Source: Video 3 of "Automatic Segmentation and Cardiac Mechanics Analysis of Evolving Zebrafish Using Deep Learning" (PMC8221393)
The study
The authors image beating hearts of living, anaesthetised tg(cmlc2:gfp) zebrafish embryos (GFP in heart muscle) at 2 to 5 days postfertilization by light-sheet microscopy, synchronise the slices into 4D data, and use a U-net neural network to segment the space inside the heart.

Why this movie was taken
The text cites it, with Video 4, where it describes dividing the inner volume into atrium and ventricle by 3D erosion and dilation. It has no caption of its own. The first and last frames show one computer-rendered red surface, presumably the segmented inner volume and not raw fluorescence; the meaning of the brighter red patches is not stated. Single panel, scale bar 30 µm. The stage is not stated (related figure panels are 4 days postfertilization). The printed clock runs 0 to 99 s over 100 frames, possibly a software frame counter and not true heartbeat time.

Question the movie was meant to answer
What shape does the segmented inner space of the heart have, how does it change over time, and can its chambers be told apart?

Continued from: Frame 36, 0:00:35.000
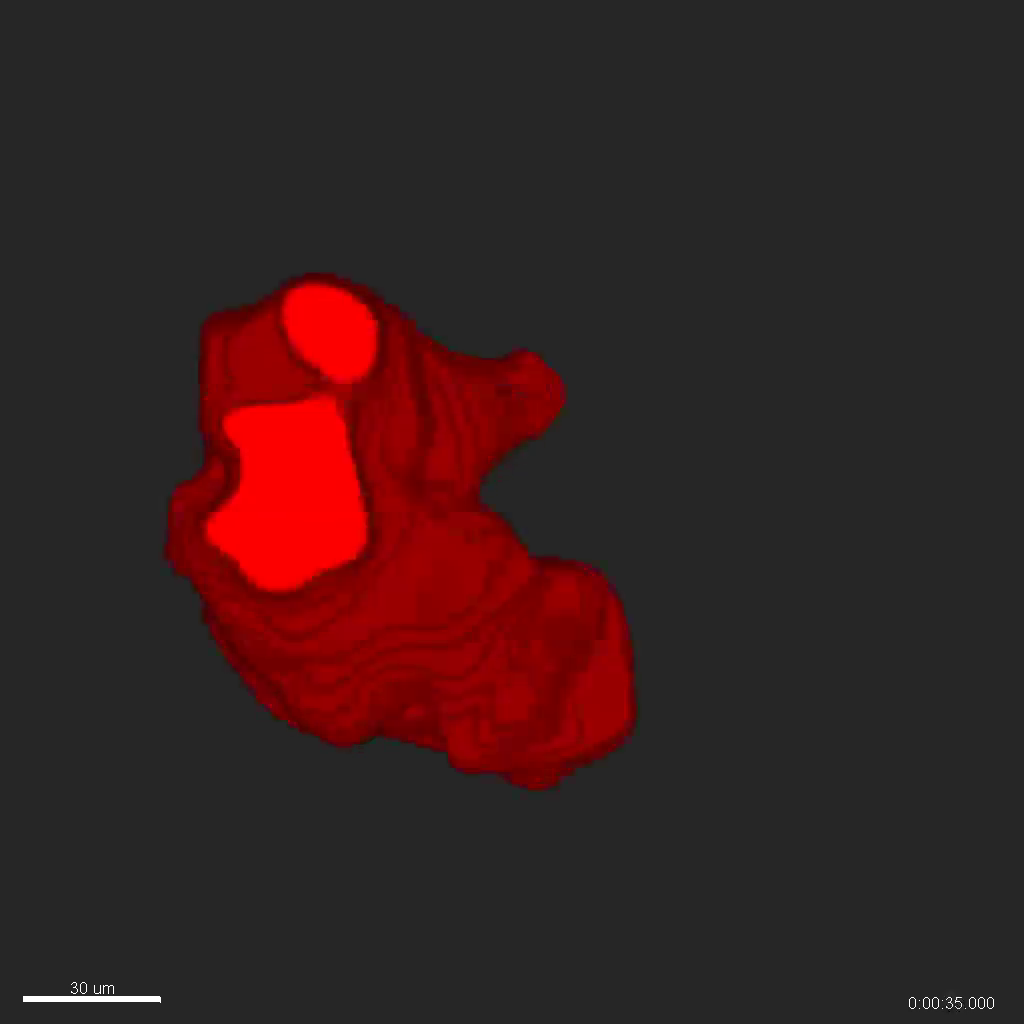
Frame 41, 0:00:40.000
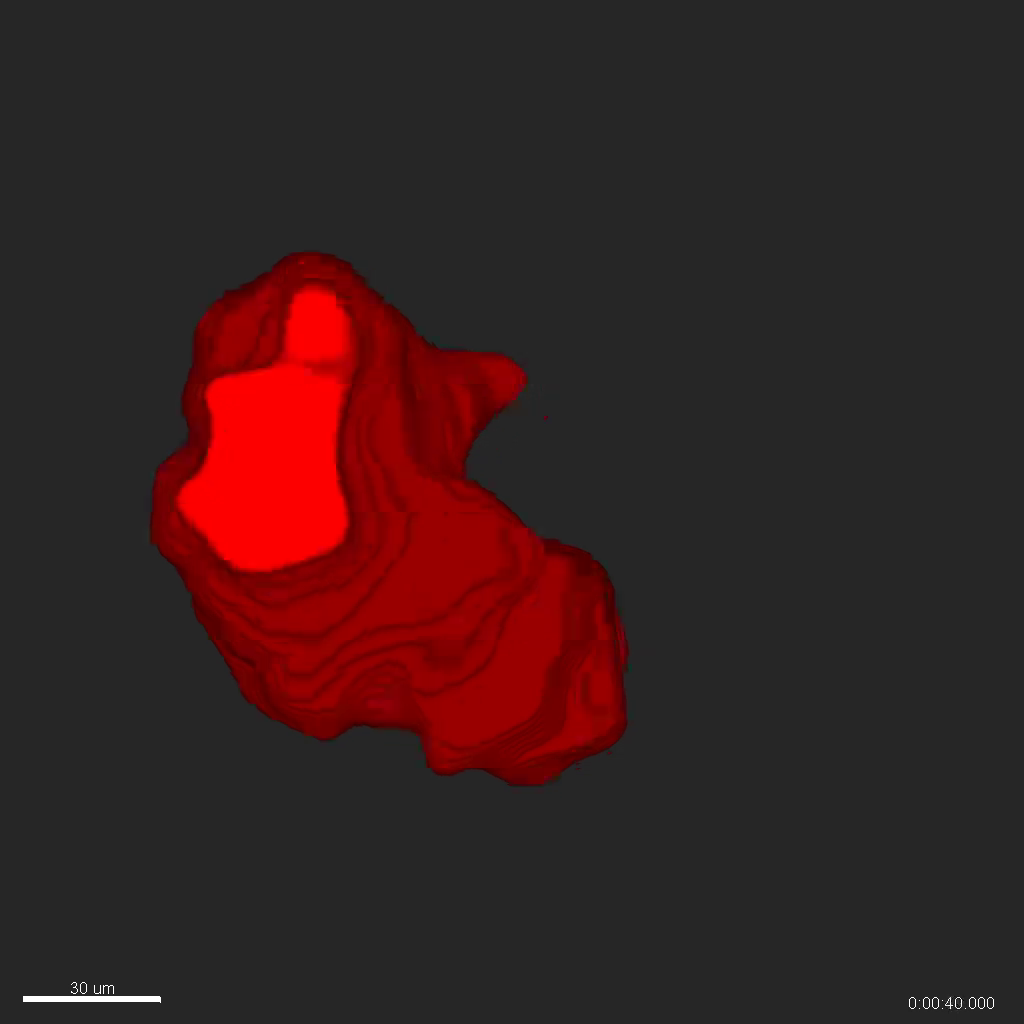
The broad body is probably nearing the end of filling: its relaxed wall stretches quickly at first, then reaches a plateau. Its far end advances about 4–5 µm in all, half of that in the first step, and its outer side moves out about 3 µm. The lobe across the notch holds nearly still, then draws in by 1–2 µm toward the end. The later change is therefore mostly a small shift or tilt, with little expansion. The partner chamber's outline reaches its smallest at 39 s in the companion movie, so the end of its emptying coincides with this plateau.

The two bright patches join at once. From about 39 s the rounder one narrows and dims beside the bridge, probably tilting away from the stack's edge, while the larger one widens slightly.

This repeats the sequence seen up to 7 s, supporting a beat of roughly 33 clock units. The slim lobe's retract–reappear–retract pattern also recurs, either as a reproducible part of the beat or because the canal is cut again at similar places.

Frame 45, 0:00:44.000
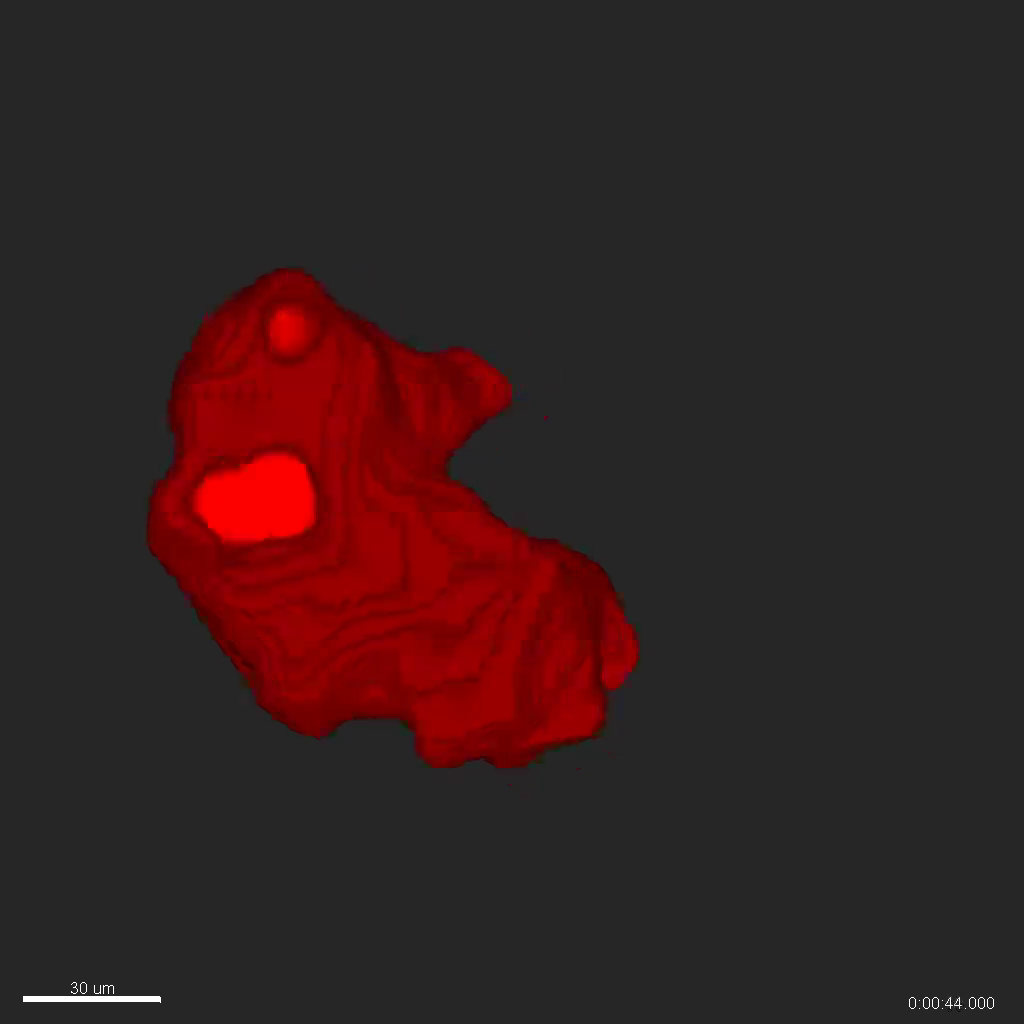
The chamber is entering contraction again as its partner refills: its muscle wall is probably shortening along the cavity's length, with a sideways swing. The cavity's two ends draw toward each other by about 4 µm each, the end near the bright patches mainly after 42 s and the opposite end more steadily. The outer shoulder moves out by about 3 µm, but the wall beside the notch moves the same way by a similar amount, so the body swings or twists rather than becoming rounder. The partner chamber's outline grows by about 60% in the companion movie over the same interval.

The bright patch narrows, breaks up at 43 s and falls to about a third of its area, suggesting that the lumen is leaving the stack's edge. A small flap emerges step by step from the lobe across the notch, possibly a thin lumen filling or rotating into view.

Most of this matches 7–10 s, including the isolated dome and the slim lobe's extension and snap back. The canal stump's jumps are therefore not random noise; they may be true motion or a cut that falls in similar places in each beat.

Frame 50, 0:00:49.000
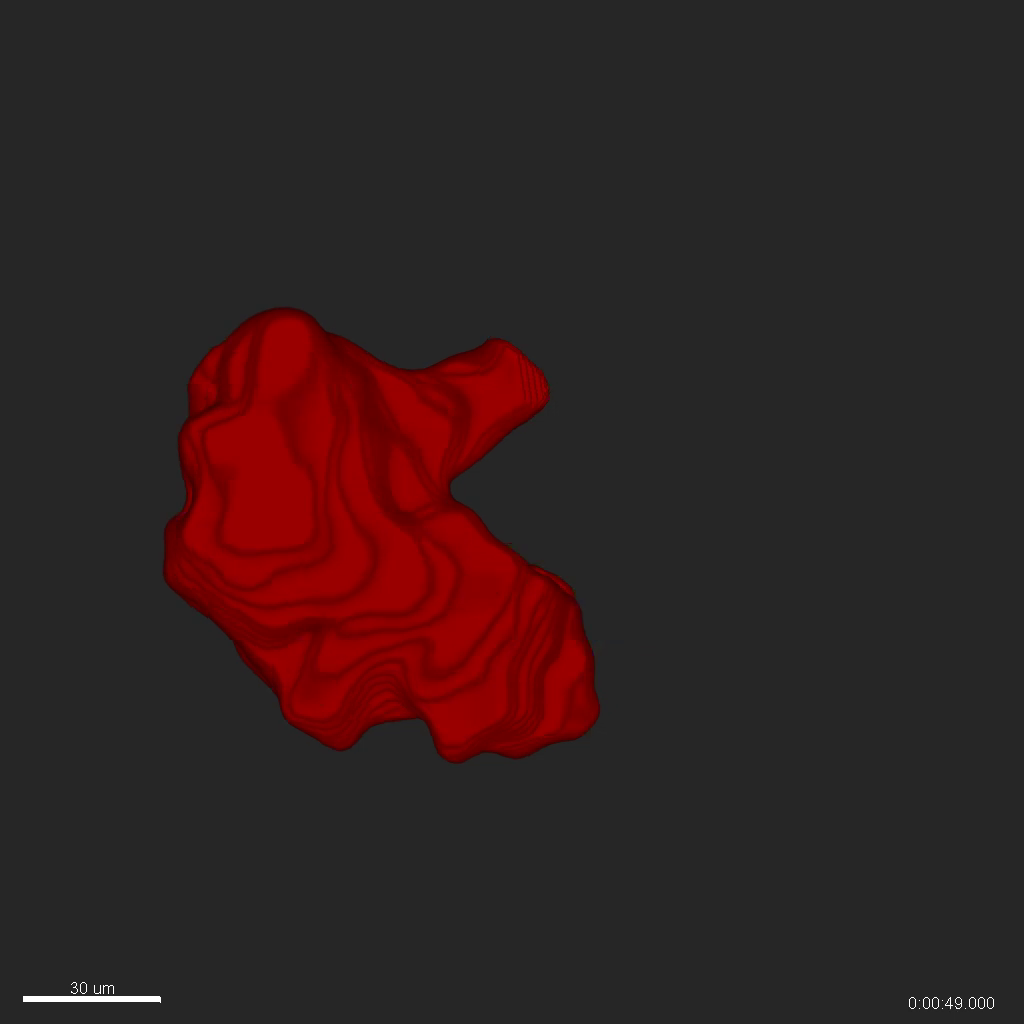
The heart repeats its contraction, with the cavity probably emptying as muscle shortens around it. The broad body's far end retreats steadily by nearly 2 µm per step, about 9 µm in all, while the opposite end stays almost fixed. Its outer shoulder reverses its bulge and draws in by 3–4 µm, faster after 47 s. The small dome flattens first and the bright patch then dwindles to nothing by 48 s, suggesting that the lumen is also leaving the stack's edge. The partner chamber's outline grows by about a quarter meanwhile, so the two again change in opposite directions.

These changes closely match 10–15 s, strengthening a repeat of about 33–34 clock units. The flap across the notch again holds steady and then nearly vanishes in one step. The slim lobe does not follow: it jumps out by about 12 µm at 48 s and stays, whereas it was short near 15 s. This weakens an exact replay, and suggests that the cut along the canal left a longer stump here.

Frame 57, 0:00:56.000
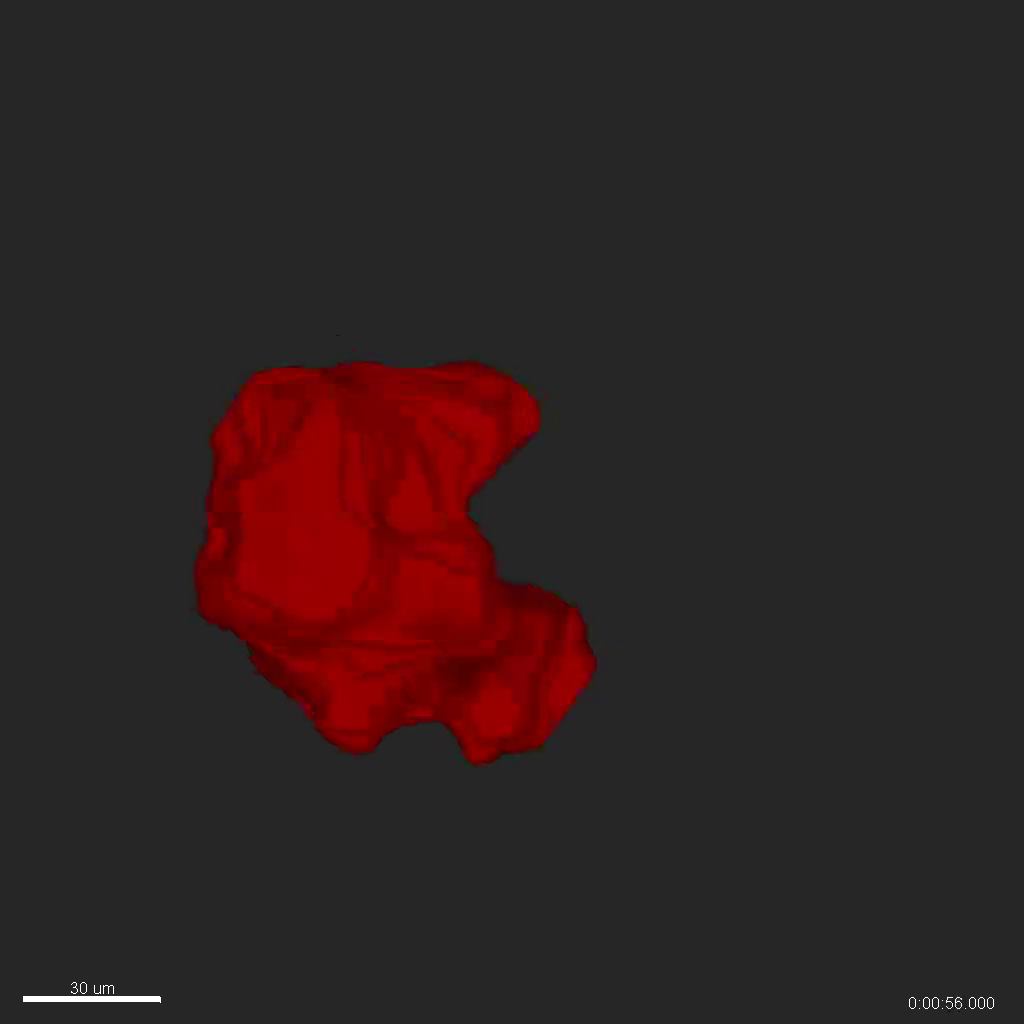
The broad body is probably nearing the end of its contraction, with muscle squeezing the lumen from several sides. Its far end retreats about 12 µm, at over 2 µm per step at first and nearer 1 µm or less by the end, while the opposite end stays almost fixed. Its outer side draws in by 6–7 µm and the wall between the notch and the blunt lobe also bends inward, so drift cannot explain the change, although twisting could add to it. This inward bend leaves a waist between the body and the blunt lobe. It is not the atrioventricular canal, since the undivided companion places both sides of it in one chamber and the bridge to the partner at the slim lobe. The partner's outline is nearly steady, about 2% larger, so its refilling has again paused while this chamber finishes emptying.

The slim lobe snaps back about 14 µm at 50 s, the step after its retraction in the first beat, then re-extends by a similar amount through 55 s. Its steadier regrowth could be canal widening or rotation. The flat terrace flickers and ends large, but it may be the next slice down, so it does not settle whether depth is being lost.

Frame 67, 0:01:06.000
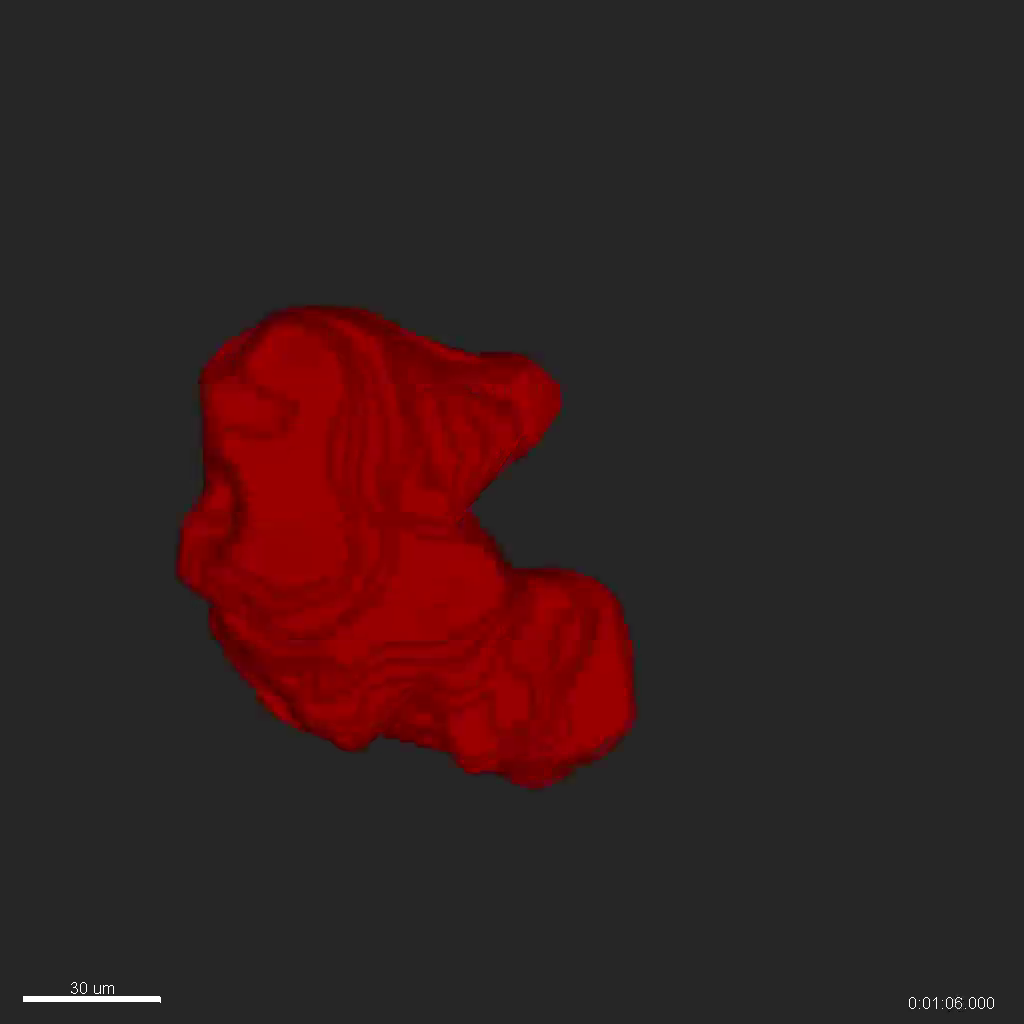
The chamber passes through its most contracted state and relaxes again, repeating the turnaround near 27–33 s. The broad body's far end holds nearly still until about 61 s, then advances roughly 14 µm, faster with each step, and its wall facing the notch moves outward. Relaxing muscle and inflowing blood probably stretch the cavity. The partner's outline is largest at 60–62 s and falls by about a quarter by 66 s, so this chamber again begins to fill as its partner empties.

The blunt lobe stays large while the body is already small, loses about 19–20 µm between 58 and 61 s, and returns by about 21 µm in the single step to 64 s, after the body has begun to expand. This is unlikely to be delayed contraction, because the undivided companion kept the lobe through the same phase of the first beat. A squeezed, narrow neck was probably severed in processing and then restored.

The bright patches present at 33 s are still absent, favouring a beat nearer 34 units. The waist seen at 56 s shallows as both sides fill, as a fold within one chamber would.

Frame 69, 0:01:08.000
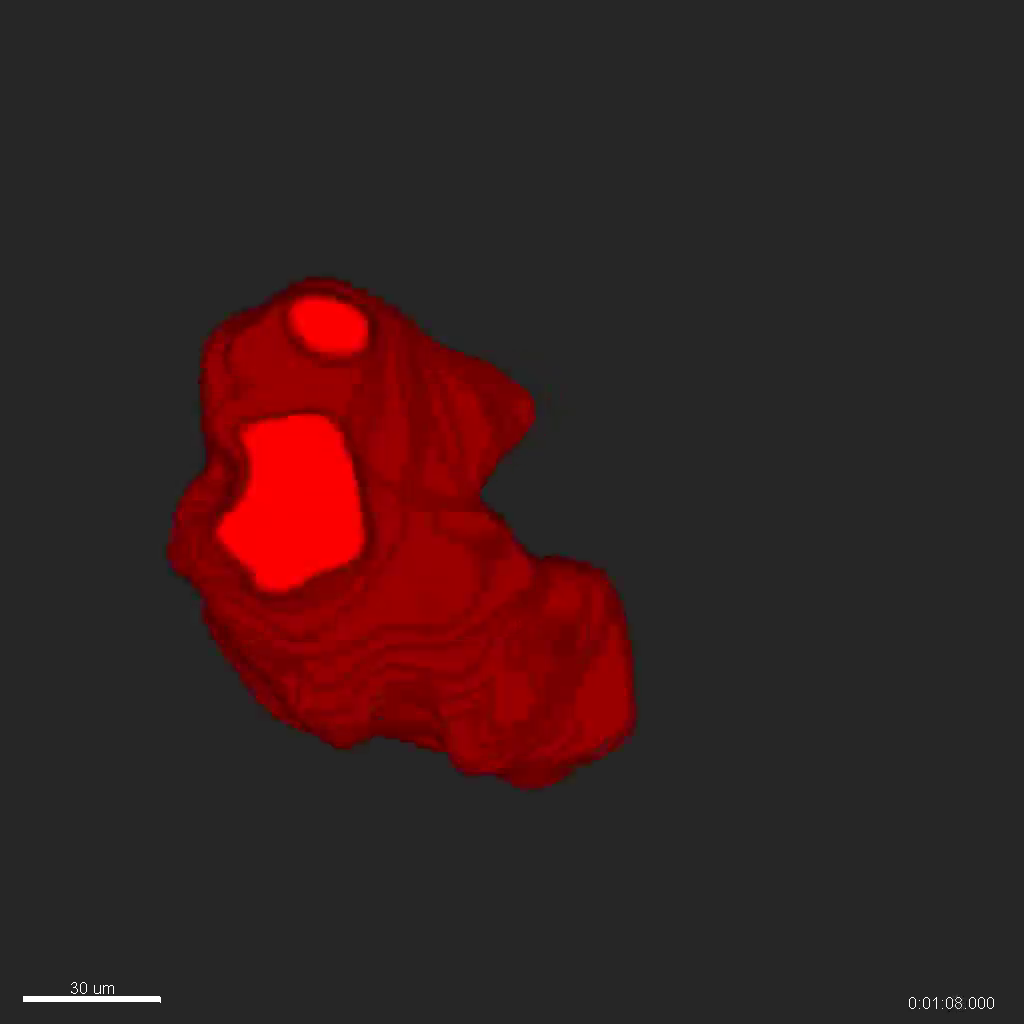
The broad body is still filling, as its relaxed wall is probably stretched by incoming blood. Its far end advances about 3 µm in each step, its outer shoulder moves out slightly, and the wall bordering the notch bulges. The lobe across the notch keeps its outer edge, so drift cannot explain this. The partner chamber's outline shrinks by about a fifth over the same two steps, as if passing its blood here. The slim lobe, the probable canal stump, draws back about 6 µm, which twisting or a shifted cut could explain.

The bright patches return inside the flat terrace. The main one appears at 67 s and then nearly doubles, while a shaded dome at the far end becomes a round bright patch one step later. That order supports my reading of the terrace as lumen lying just inside the stack's edge and the patches as cut faces, though expansion and tilt toward the edge remain inseparable.

The sequence resembles 33–35 s, supporting a beat of 33–34 clock units.

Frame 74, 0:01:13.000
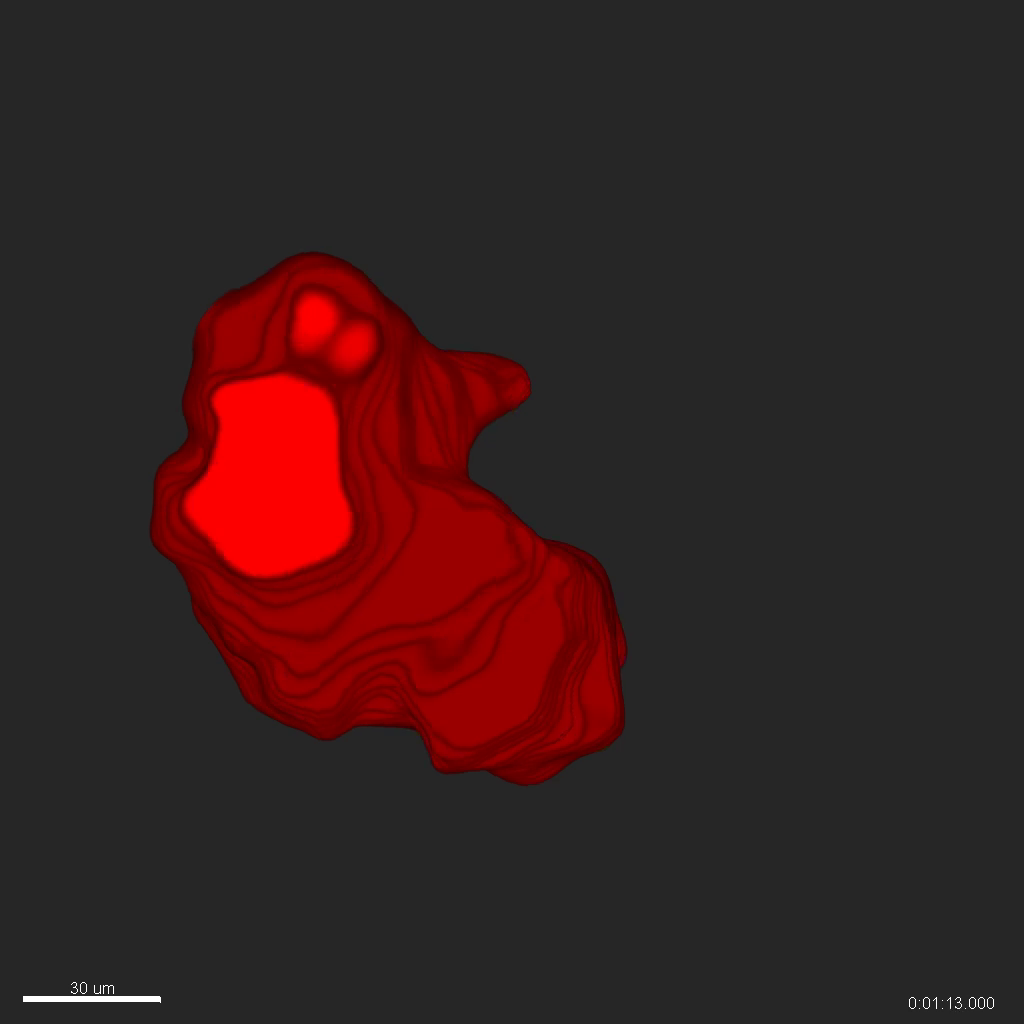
The broad body is finishing its filling: the relaxed wall stretches fast, then reaches a plateau, as near 40 s. Its far end advances about 5 µm, roughly three-quarters of it by 70 s, and its outer side moves out nearly 4 µm. The lobe across the notch holds still until 71 s, then draws in by about 2 µm, so the late change is mainly a small shift or tilt. The partner chamber's outline reaches its smallest at 72 s, so its emptying again ends as this plateau sets in. The slim lobe keeps its reach while its base thins to a peg, perhaps by rotation or as the canal lumen narrows.

The main bright patch grows by about a third, but here the rounder one stays separate, whereas the two joined near 36–40 s. That weakens an exact replay of one cycle and makes the bridge between them too variable to define anatomy. The rounder patch enlarges, then becomes two small domes at 72 s, probably because the lumen there grazes the stack's edge, although the rendering sharpens in the same step.

